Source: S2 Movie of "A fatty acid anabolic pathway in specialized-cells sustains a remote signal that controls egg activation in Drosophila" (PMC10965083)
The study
The authors use RNAi to knock down fatty-acid-synthesis enzymes in the oenocytes (lipid-metabolising cells beneath the abdominal cuticle) of Drosophila melanogaster females, and examine several steps of female reproduction.

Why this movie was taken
It is part of a check on sperm stored in the female after mating. The female carries promE-gal4 (oenocyte driver) > FASN3-RNAi (a fatty acid synthase); companion movies show a control and a CG6432-RNAi female. Females were mated with males carrying ProtB-DsRed-monomer, which labels sperm nuclei (presumably the orange signal). The seminal receptacle, a sperm storage organ, was dissected and mounted in a buffered medium with trehalose. Single panel, fluorescence microscope. The methods give 10 s of time lapse at 0.15 s per frame; the file has 73 frames, so about 10 to 11 s. No clock or scale bar is visible; scale, time since mating and the identity of the other bright patches are not stated.

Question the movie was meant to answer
Do the stored sperm move in the seminal receptacle of this female, and if so how, and how fast?

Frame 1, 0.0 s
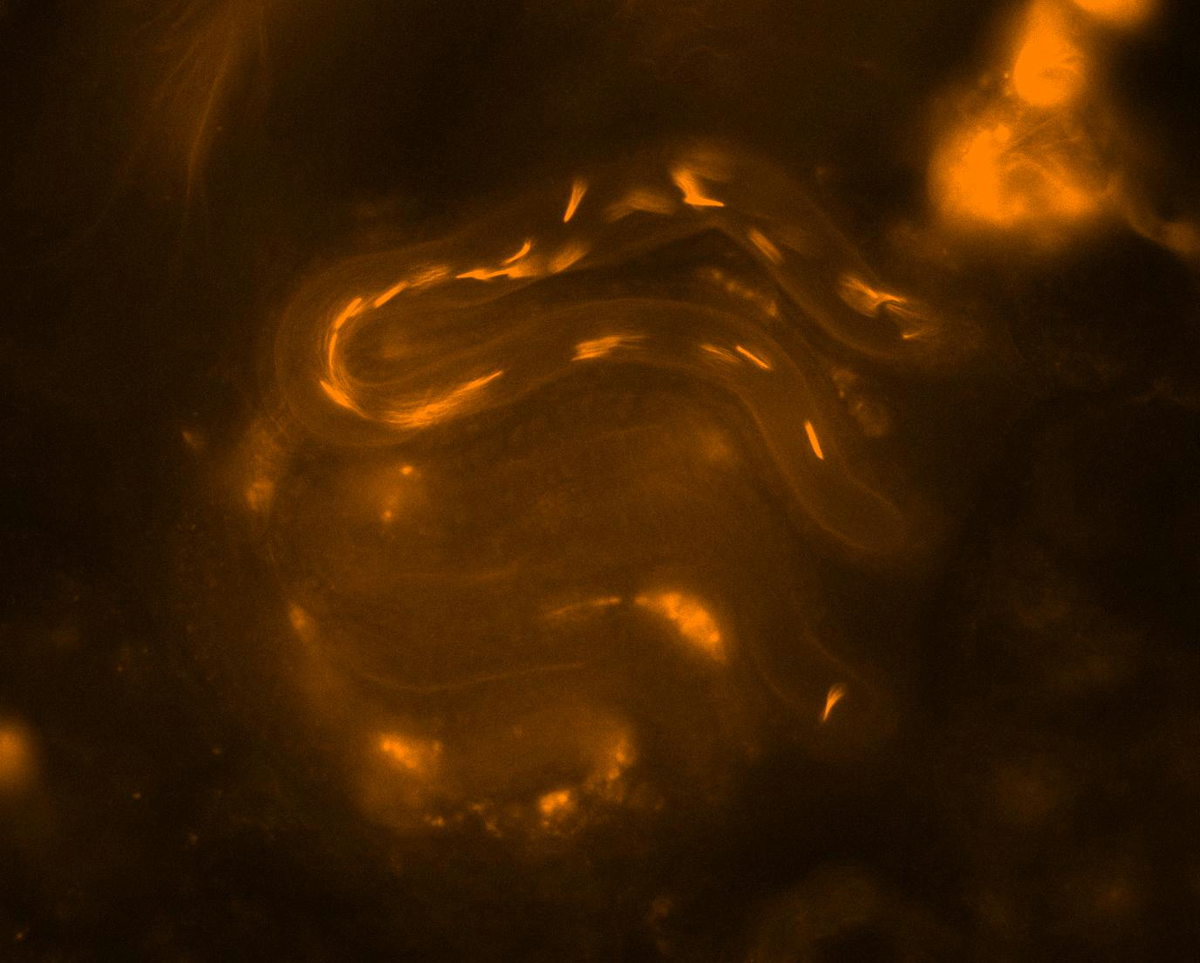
The seminal receptacle is a long, blind, folded tubule opening into the uterus, where a mated *Drosophila* female keeps the sperm she draws on first for fertilization. Each sperm has a needle-shaped head of roughly 10 µm and a tail nearly 2 mm long, so stored sperm lie lengthwise in the narrow lumen; in other studies their flagella keep beating during storage. ProtB-DsRed is a protamine fusion packed into sperm chromatin, so it reports heads and leaves tails essentially unmarked. FASN3 is knocked down in the female's oenocytes, not in the sperm, so any effect would have to be indirect, through her lipid physiology or the storage environment. The test is whether these sperm still move.

This female has received and stored sperm: slender labelled nuclei lie within the folded tubule, mostly aligned with its axis, crowded around one hairpin bend and sparser along the other limbs. Faint fibres beside them are probably tails or wall structure. Some heads are crisp, while others fan out or smear, which could mean sideways sweeping during the exposure, but defocus or overlapping heads would look similar. Motility therefore cannot be judged yet. The large bright masses outside the tubule remain unidentified and may be autofluorescent tissue.

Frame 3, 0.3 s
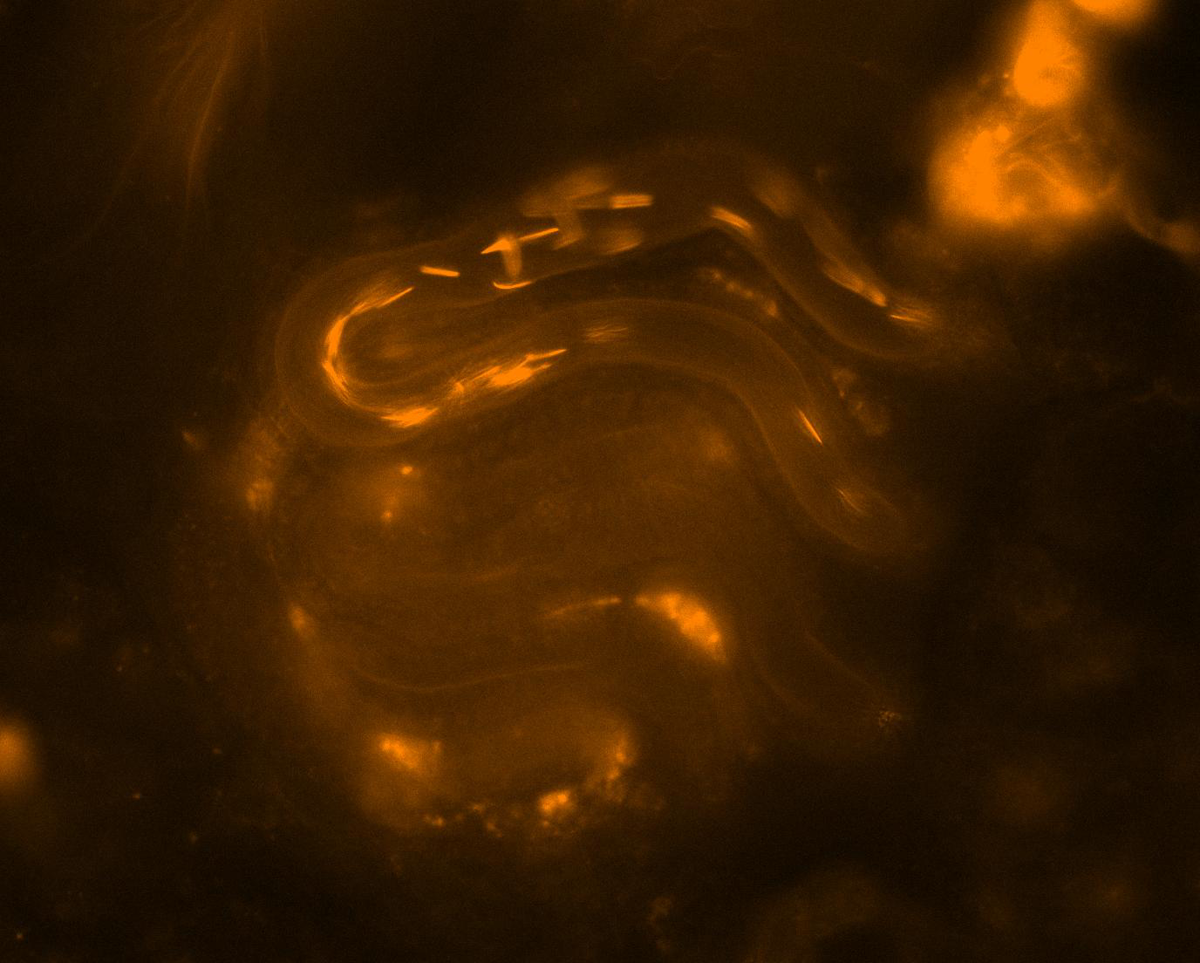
The stored sperm are motile and progress along the lumen: sparse heads past the crowded hairpin advance away from it along the lower limb, while several in the upper limb move toward it, suggesting one shared direction of travel around the bend. Heads followed in the sparse stretches shift by roughly their own length each 0.15 s, or about 60 to 70 µm/s if a head is 10 µm, though matching identical heads between frames carries some risk. The tubule wall stays still, so neither drift nor visible wall contraction explains this.

Many heads also swing across the lumen, leaving broad, stepped smears in the wider upper limb; this favours sideways sweeping over defocus alone. Beating of their unlabelled flagella probably drives both motions, perhaps with crowded neighbours entraining each other, although luminal flow could contribute. Which end is blind is not shown, so the direction cannot be called entry or exit. FASN3 knockdown in the oenocytes has not abolished sperm motility here; a comparison of speed needs the control.

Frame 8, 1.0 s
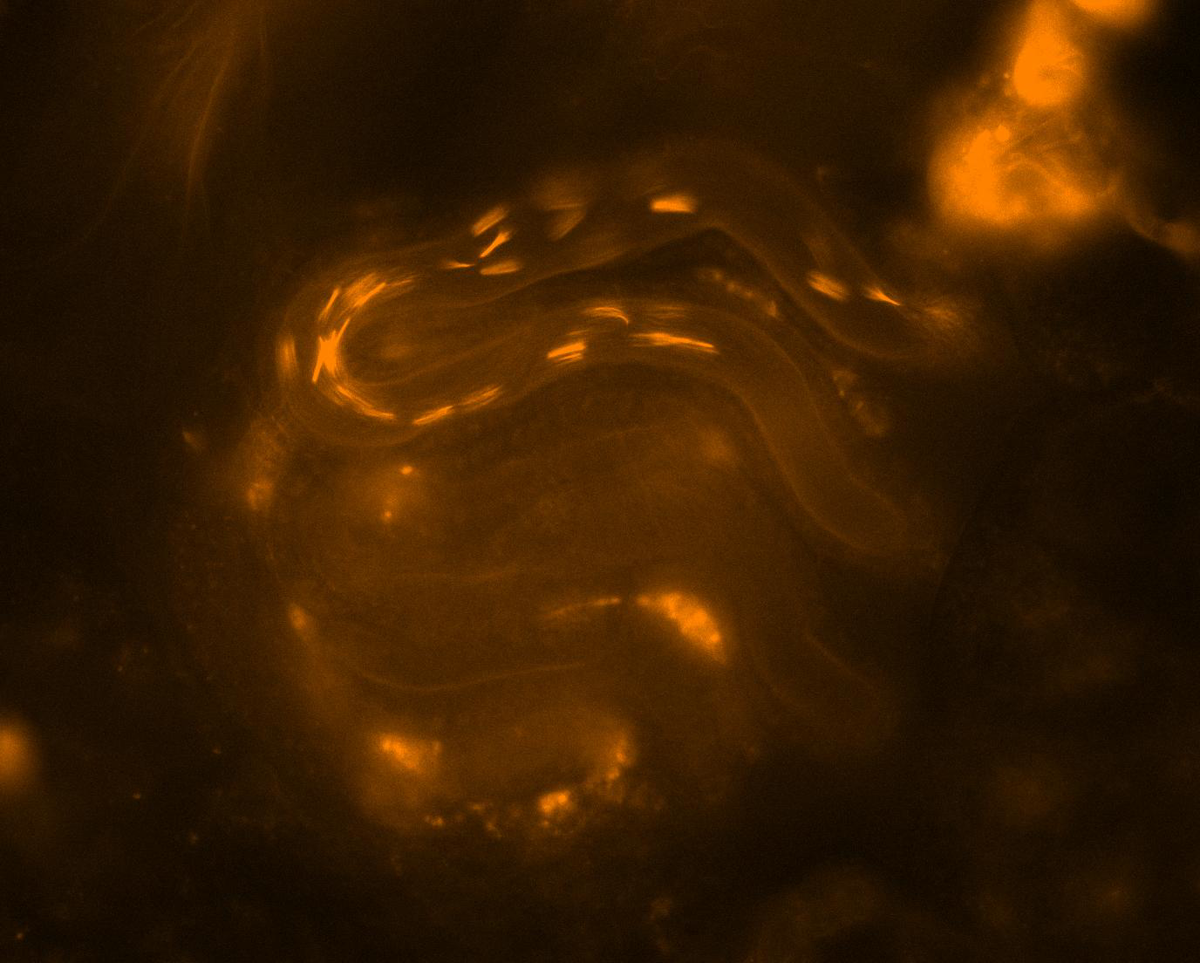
The stored sperm keep travelling in one shared direction, and the crowd in the hairpin turns over rather than sitting there. The group that filled the bend slides out along the lower limb, while a following group comes down the upper limb and has taken its place by 1.0 s. Another head further back in the upper limb follows, and the few heads farther along the lower limb leave view.

The leading heads on the lower limb advance about four head lengths in 0.7 s, roughly 50–60 µm/s if a head is 10 µm. This supports the earlier estimate, though the leader could change identity.

Sideways lashing is strongest in the wider upper limb, where heads cross and fan out, and weaker in the bend, where they follow the wall. Lumen width probably limits how far each flagellar wave swings a head. Such varied, individual lashing makes passive carriage by luminal flow alone less likely, but does not exclude some flow.

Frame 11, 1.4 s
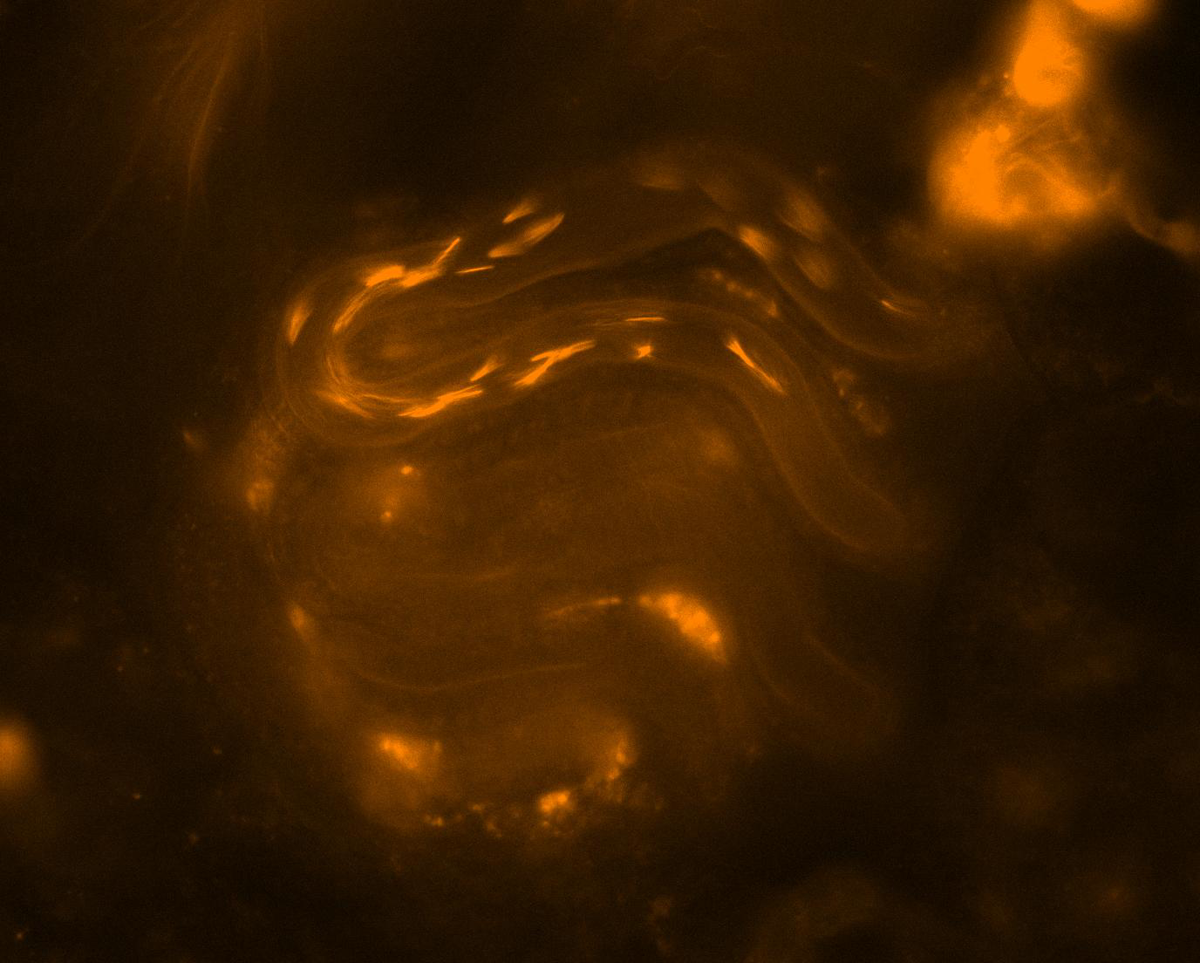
The sperm keep streaming around the hairpin in the same direction, arriving in groups. The group packed at the bend's apex slides onto the lower limb, leaving mostly thin, wall-following arcs. Followers collect at the upper shoulder, and more heads descend from the far end of the upper limb, behind a nearly empty stretch. Probably neighbouring flagella bundle and carry their heads along together, although uneven loading of the tubule could also produce such groups.

The leading heads on the lower limb advance about two head lengths, near 50 µm/s on the 10 µm assumption; some upper-limb heads may go faster, but their identities are uncertain. No head is clearly seen reversing.

Lashing also occurs in the lower limb, where heads briefly cross, form hooks or shrink to compact spots. Heads may be tilting through the focal plane, making the beating three-dimensional, while overlap could explain the hooks. Sustained progression and lashing strengthen the case for active motility in this FASN3-knockdown female.

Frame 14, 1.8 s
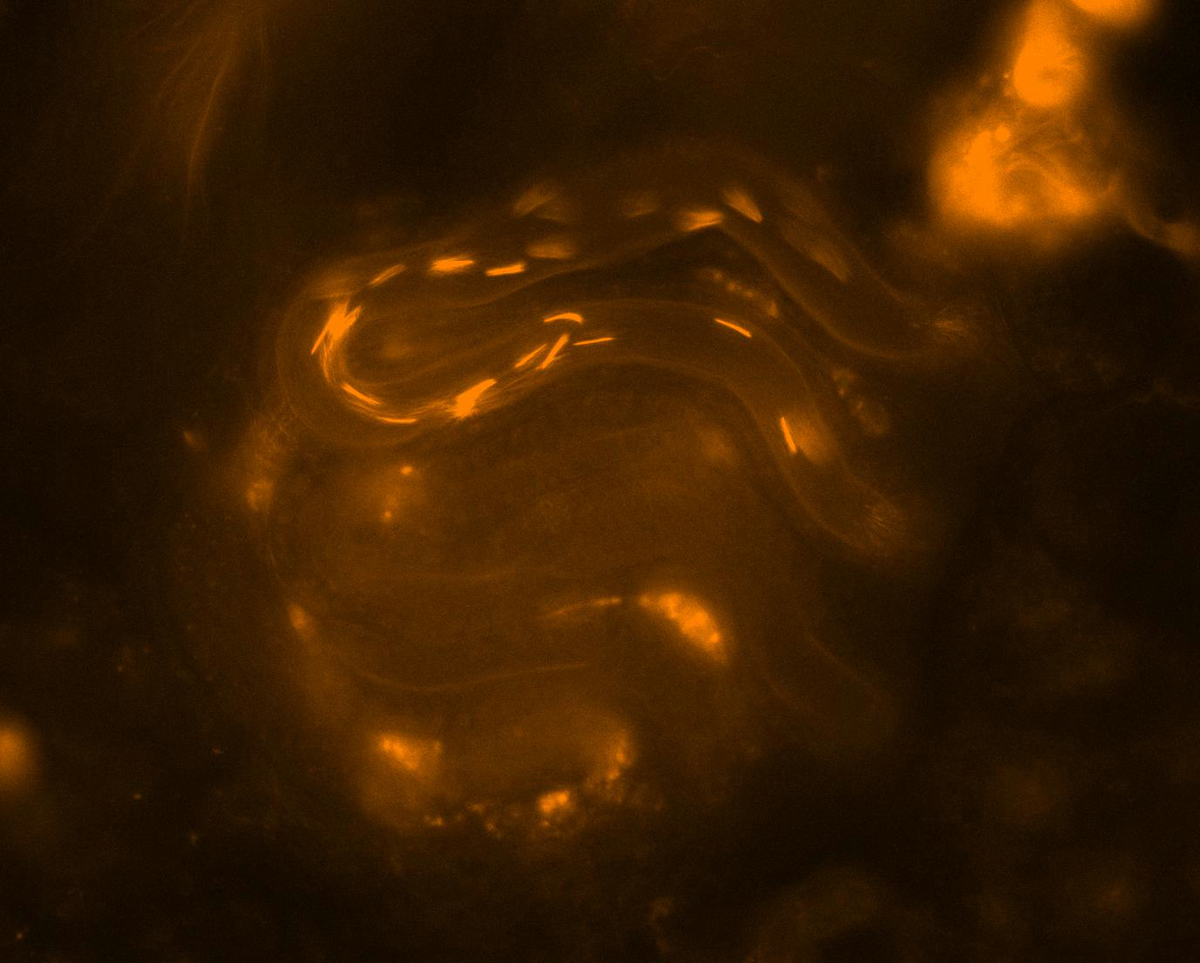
The stored sperm stream the same way but not at one speed, as expected if each is driven by its own flagellum and hindered by its neighbours and the walls. On the lower limb, the leading head advances almost two head lengths in 0.4 s (about 40–45 µm/s on the 10 µm assumption). A head along the inner wall covers a full length at first, then under half a length in the last step. A hooked head nearer the bend hardly advances between 1.7 and 1.8 s. A cluster rounding the bend may reach 70–80 µm/s, though its members may have changed. Uniform luminal flow would not easily produce this variation.

More sperm arrive from the far end of the upper limb, and the stretch that was nearly empty is refilling. At the lower limb's far fold, empty of sharp heads since about 1 s, a fine fan appears at 1.8 s, well ahead of the leading head. It cannot have come from the hairpin side, so a sperm has probably come back into focus there from the next loop, lashing as it rounds the turn. Motility therefore persists in this FASN3-knockdown female.

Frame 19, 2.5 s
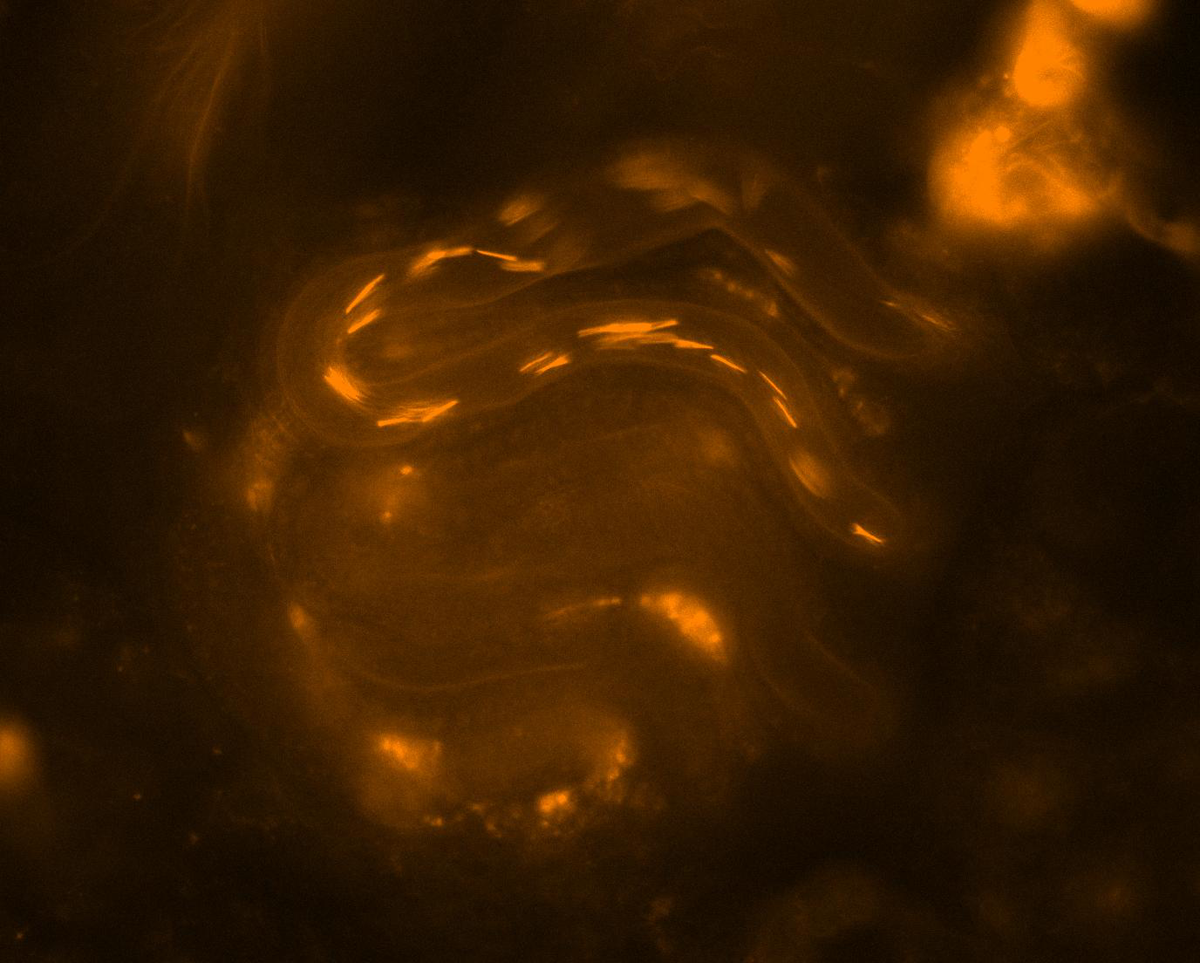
The one-way stream begins to break up, because single sperm now stop or turn back while the lower-limb file still runs forward. One group leaves the bend and its front advances about five head lengths in 0.7 s, near 75 µm/s on the 10 µm assumption, then spreads into a nearly parallel file where the limb curves.

Just ahead, one head hardly advances before 2.2 s: it bends and turns partly across the lumen while a follower closes on it. The pair forms a V by 2.4 s, and heads lie in line again by 2.5 s. Probably a sideways flagellar stroke briefly turns the head from its path, and the wall or neighbouring tails help realign it.

Near the far fold, a head comes out of the next loop at 1.9 s, against the stream. By 2.5 s a blurred head there slides about a length back toward the hairpin while another leaves into the fold; they could be exchanged leaders. In the upper limb, heads stall at the curve, one on the inner wall then steps back about a length, and a sharp head at the far end backs away from 2.2 s. Opposite moves within one still-walled tube favour individual propulsion over uniform flow.

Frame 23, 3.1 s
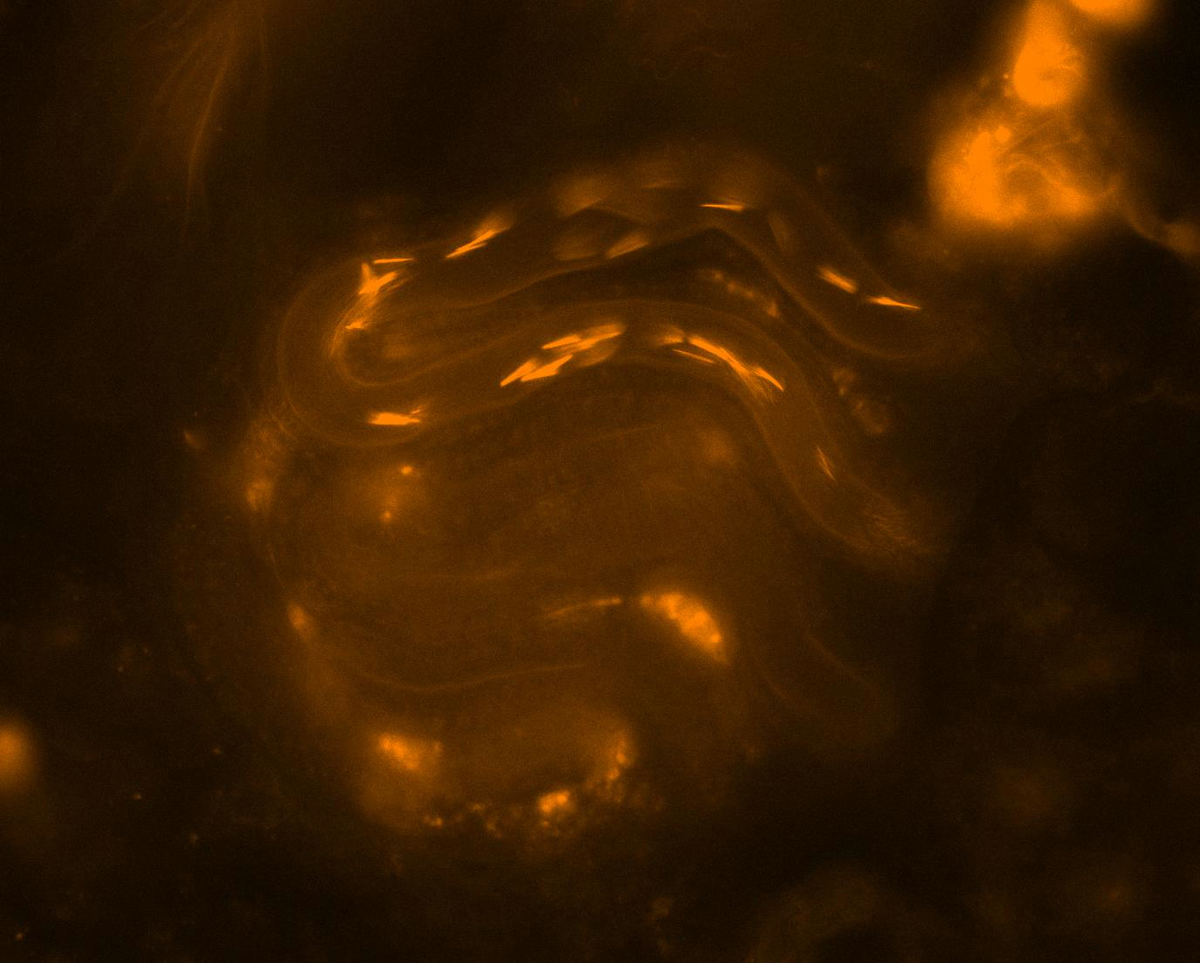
The upper limb reverses while the lower limb still runs forward, so sperm now leave the hairpin region in both directions. Along the upper limb's inner wall one head backs away from the hairpin by about two thirds of a length per frame until 2.8 s. A narrow oblique head drifts the same way at 20–25 µm/s on the 10 µm assumption, and by 3.1 s another inner-wall head starts back as well. At the limb's far end one head comes the other way, about two lengths in 0.6 s (roughly 30 µm/s), with another following, so the limb carries both directions. Flow through a tube with still walls cannot diverge like this, so the flagella must drive it; reversed waves or pull from long tails are possible causes.

On the lower limb, a lone head covers about 1.5 lengths from 2.6 to 2.9 s, 50–60 µm/s, before merging into a group. A blurred head from the far fold slips past it toward the hairpin.

At the upper shoulder of the bend, heads cross into a fork and then a star, and the group makes little headway after 2.8 s, leaving the apex nearly empty by 3.1 s. Probably lateral strokes and entangled tails jam the heads there. The mid-lower-limb group also appears to stall or slip back in the last step, though exchanged identities could explain this.

